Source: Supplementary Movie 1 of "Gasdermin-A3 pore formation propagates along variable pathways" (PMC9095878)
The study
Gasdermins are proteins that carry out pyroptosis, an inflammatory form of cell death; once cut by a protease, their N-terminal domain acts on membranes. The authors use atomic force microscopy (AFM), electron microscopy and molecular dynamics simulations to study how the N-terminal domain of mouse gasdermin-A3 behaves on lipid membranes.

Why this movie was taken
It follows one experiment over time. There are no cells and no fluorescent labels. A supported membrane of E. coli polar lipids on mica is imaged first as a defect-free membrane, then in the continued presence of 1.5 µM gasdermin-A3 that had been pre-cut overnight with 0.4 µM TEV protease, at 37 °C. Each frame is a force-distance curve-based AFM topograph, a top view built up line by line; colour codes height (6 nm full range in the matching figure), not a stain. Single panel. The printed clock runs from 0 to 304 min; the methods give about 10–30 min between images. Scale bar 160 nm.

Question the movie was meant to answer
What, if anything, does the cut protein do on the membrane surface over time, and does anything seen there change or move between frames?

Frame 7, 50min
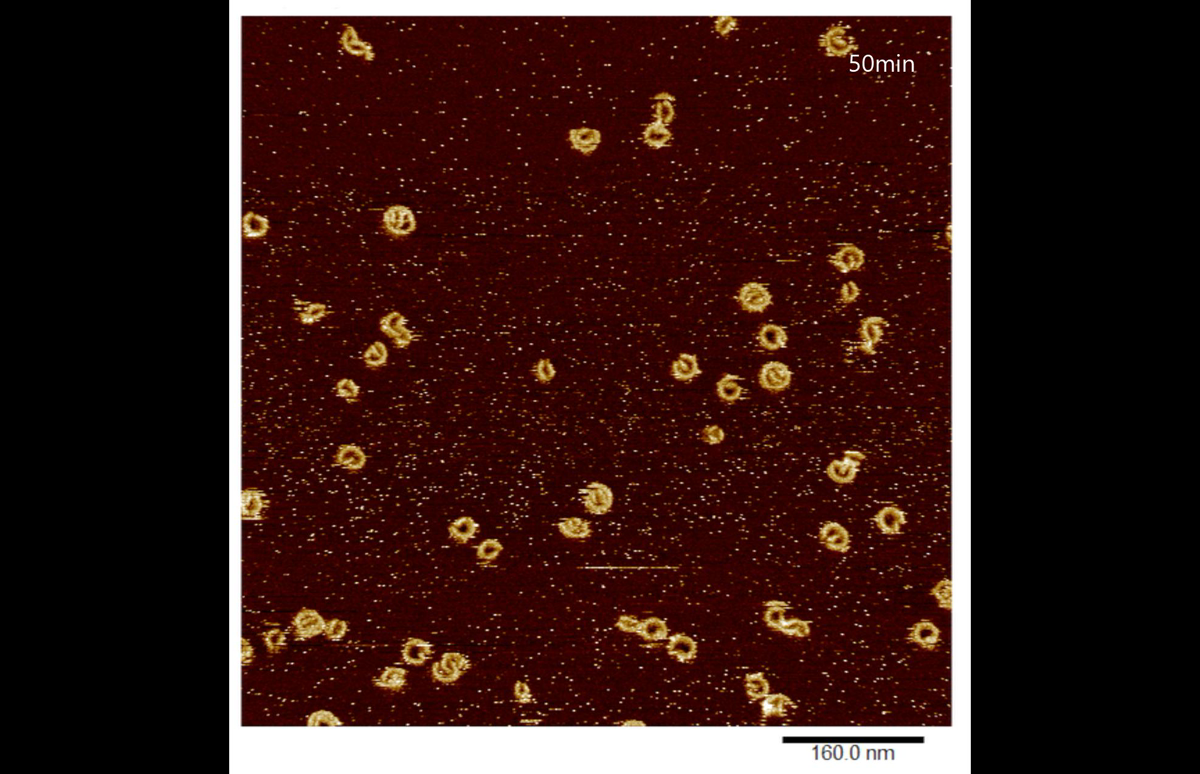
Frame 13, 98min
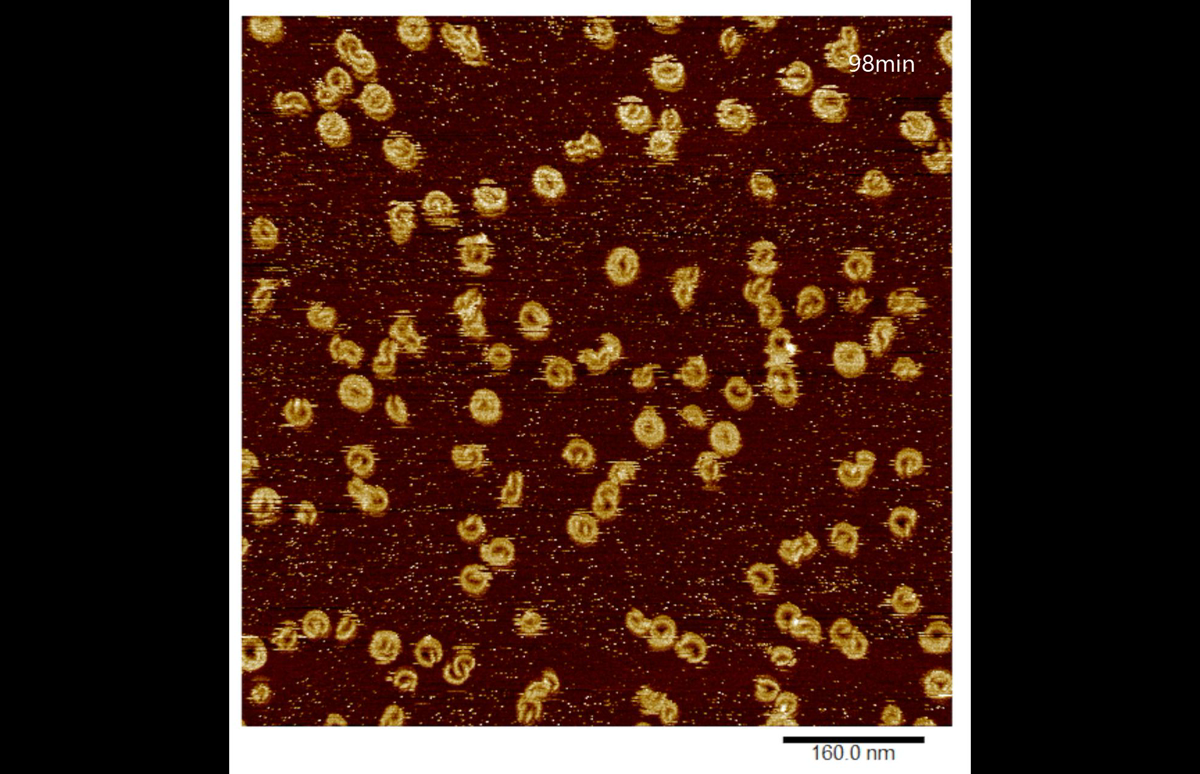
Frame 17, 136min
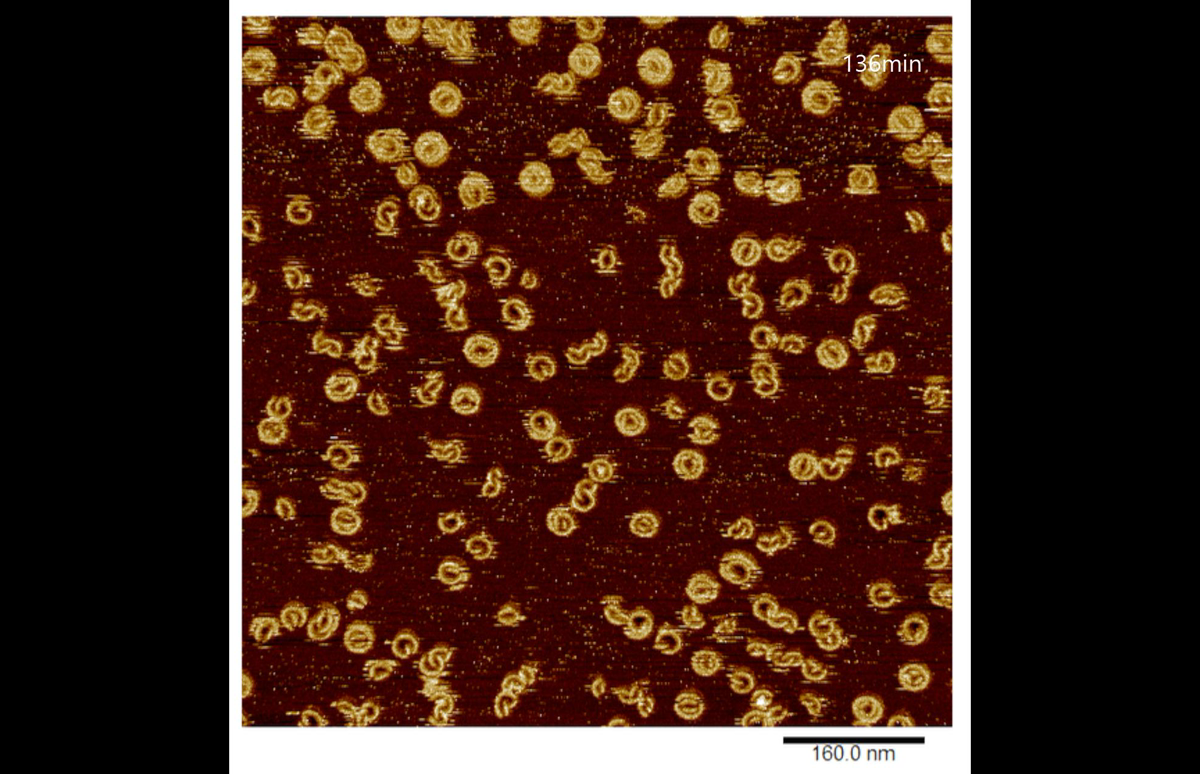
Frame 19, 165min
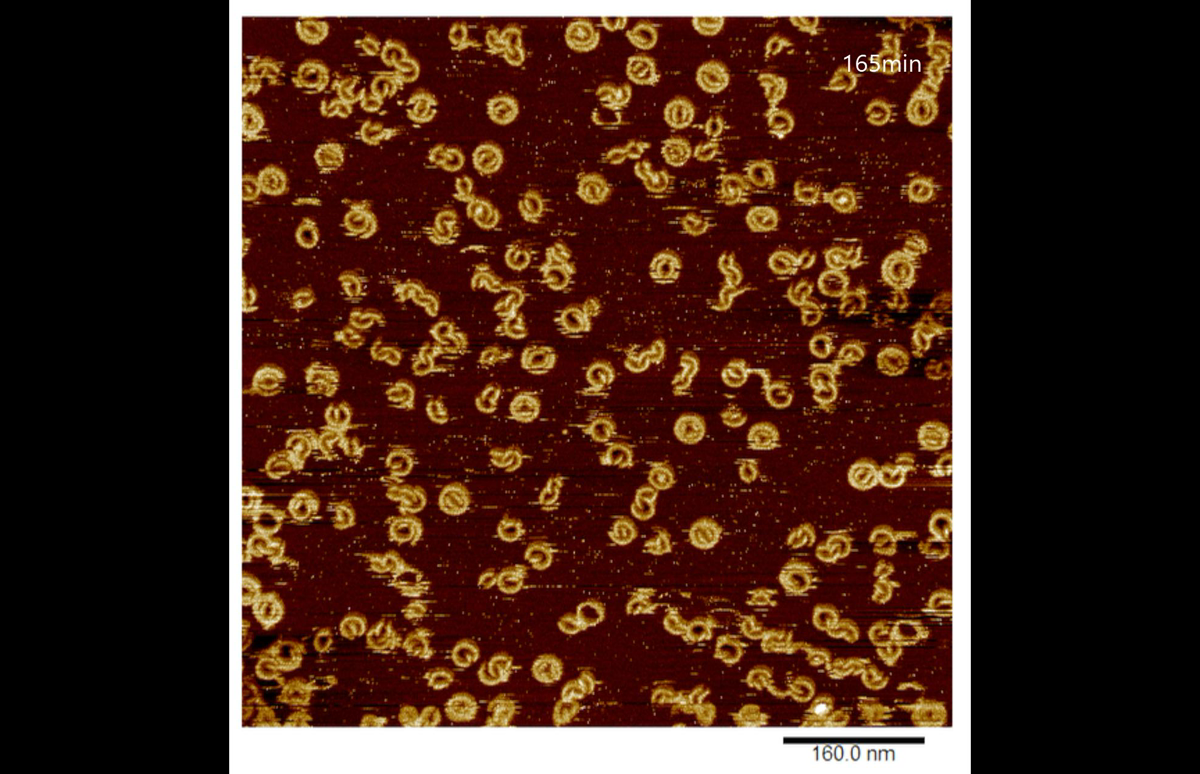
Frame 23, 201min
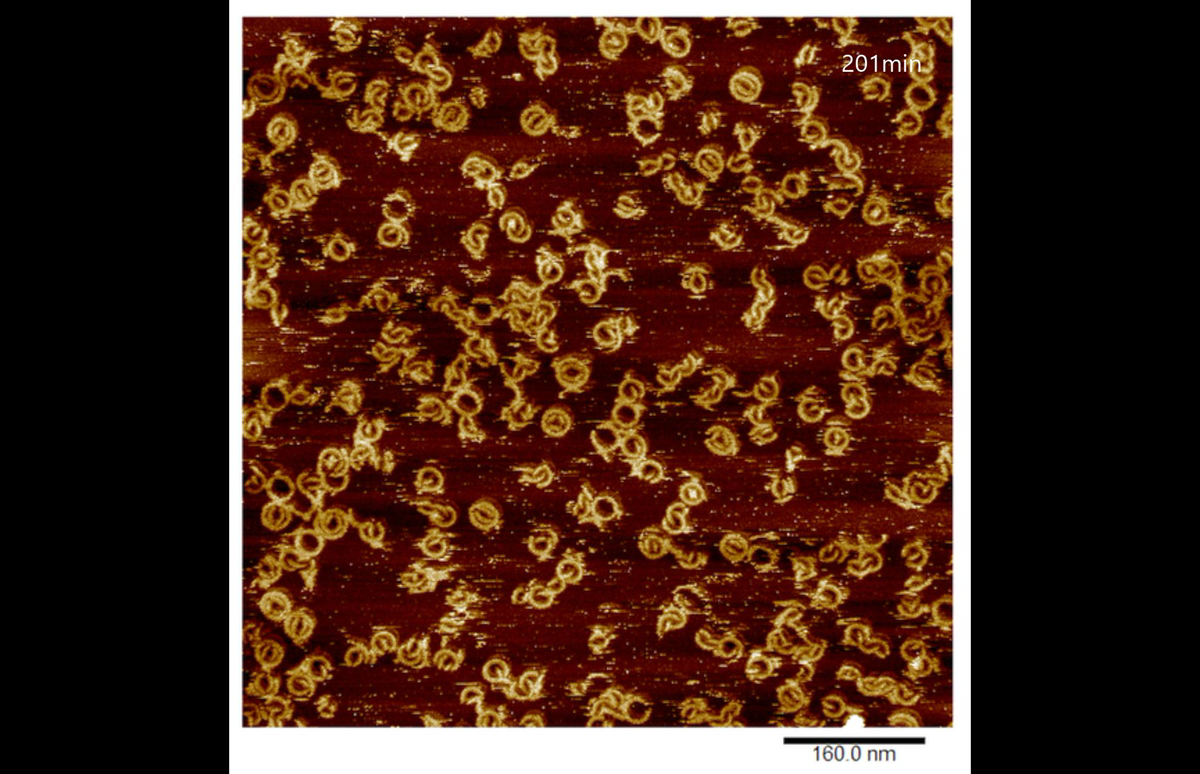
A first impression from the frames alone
Some of the earliest open-centred rings stay fixed for over two hours, unlike later empty rings. Frames: a touching pair of rings is present by 30 min and has visibly open centres from 40 min. It can be followed in almost every shown scan to about 201 min at the same spacing to neighbours, with a slit added beside it at 50 min. One member sometimes looks like a crescent. The empty rings common from 180 min often vanish within one scan. So 'empty equals mobile, slit equals fixed' is incomplete: there seem to be fixed open rings as well. Inference: these early long-lived rings are the best candidates for inserted pores, and the late rings may be attached but uninserted. Similar top views could hide two states.

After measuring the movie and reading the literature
Early open protein rings stay put for hours
Some of the first open-centred gasdermin rings to appear on the membrane stay in place for over three hours, whereas most empty rings that appear late on bare membrane are gone by the next scan, which matches the immobile, inserted and mobile, loosely attached classes that the paper already describes.

Gasdermin-A3 builds arcs, slits and rings on a membrane. The first reader saw a pair of open rings that stayed put from 30 to about 201 min and proposed that they are inserted pores, unlike the late empty rings that come and go.

What could not be tested comes first. The movie has no raw force-distance data, no non-inserting mutant and no rinse followed ring by ring. The lumen-depth test that could be run did not separate the classes: the left lumen lies below matched membrane at 136-215 min, but transient rings look equally dark. So insertion is inferred and an open pore is not shown.

The observation itself holds for this one pair. The file contains 18 scans, each shown twice. After drift correction both members are recognisable in all 14 scans from 30 to 248 min, with spacing 40.4 ± 1.3 nm to 201 min. Two details need correcting. They are near neighbours rather than touching, and only the left is a persistently open ring; the right is an unclosed C or '6'.

The contrast with late rings holds as a group. From 165 to 248 min, open rings on previously void sites had the site occupied in the next scan in 11 of 50 cases, close to the 7.3 expected by chance. On already occupied sites it was 64 of 72, against 26.5 expected. For open rings first detected by 75 min it was 66 of 66 transitions from 13 rings. A stricter image match gave 8 of 48 for void-site rings and 48 of 66 for the early cohort, but only 26 of 47 for the early cohort between 75 and 165 min, when tip sharpness changed. Transient rings were wider, 26.4 versus 24.2 nm.

I also checked whether early open rings fill in as they grow. All 11 tracked from 75 to 165 min became less open, but rings chosen at 165 min and tracked back did so in only 2 of 6 cases, and unselected objects changed little. This is largely selection.

The source paper already gives the main point: oligomers, rings included, keep their position, and mobile rings appearing after 2-3 h do not form pores and can be rinsed off. It plots the diameter difference and shows crops of this movie and displacement-free rescans. The passages I read do not claim that empty means mobile. What remains new is a per-ring persistence count that agrees. The one other movie opened is a simulation, so repetition is not testable. The finding is real but ordinary.

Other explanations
1. Inserted but lipid-plugged (pre-pore) rings rather than open pores: for, immobile pre-pores are reported and the left lumen is not below membrane level at most early scans; against, it is lower at 136-215 min, though line levelling could do this. About 40% for at least part of the period; it is a variant of the best explanation, not an exclusive alternative.
2. Weakly attached rings trapped by neighbours: for, late crowding; against, the pair was fixed at 30-60 min on a nearly empty membrane. About 5%.
3. Replacement by successive rings at one site: for, gaps of 10-30 min between scans, and chance reoccupation of any site reaches 0.24-0.45; against, the C opening and attached slit recur scan to scan. About 5%.
4. Tip artefact: for, apparent openness changes at 98-114 min; against, it cannot make neighbours in one scan differ in persistence. About 3%.

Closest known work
PMC9095878 (source, opened): nearest. Same immobile/mobile distinction, immobile open rings and diameter difference, from the same movie. Left as new here: only a per-ring persistence count.
PMC6043855 (passages opened): human gasdermin-D time-lapse AFM; arcs and slits grow and fuse into stable rings; different protein and lipids, and no mobile class in the passages read.
PMC9479151 (passages opened): simulations arguing that gasdermin-A3 pre-assembles on the membrane before insertion.
PMC11802827 (not opened; abstract opening only): gasdermin-A3 favours the adsorbed state, gasdermin-D the inserted state.

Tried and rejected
Patch correlation as the sole survival test: contact sheets showed many rings it called new were old ones with changed neighbours, so I used ring occupancy with matched chance.
Lumen darkness as a test of pore versus attached ring: failed to separate fixed from transient rings, even against a membrane null.
Early site occupancy over long gaps as proof of identity: chance reaches 0.54 by 248 min.
General loss of openness in early rings: not upheld by the reverse-selection and unselected controls.

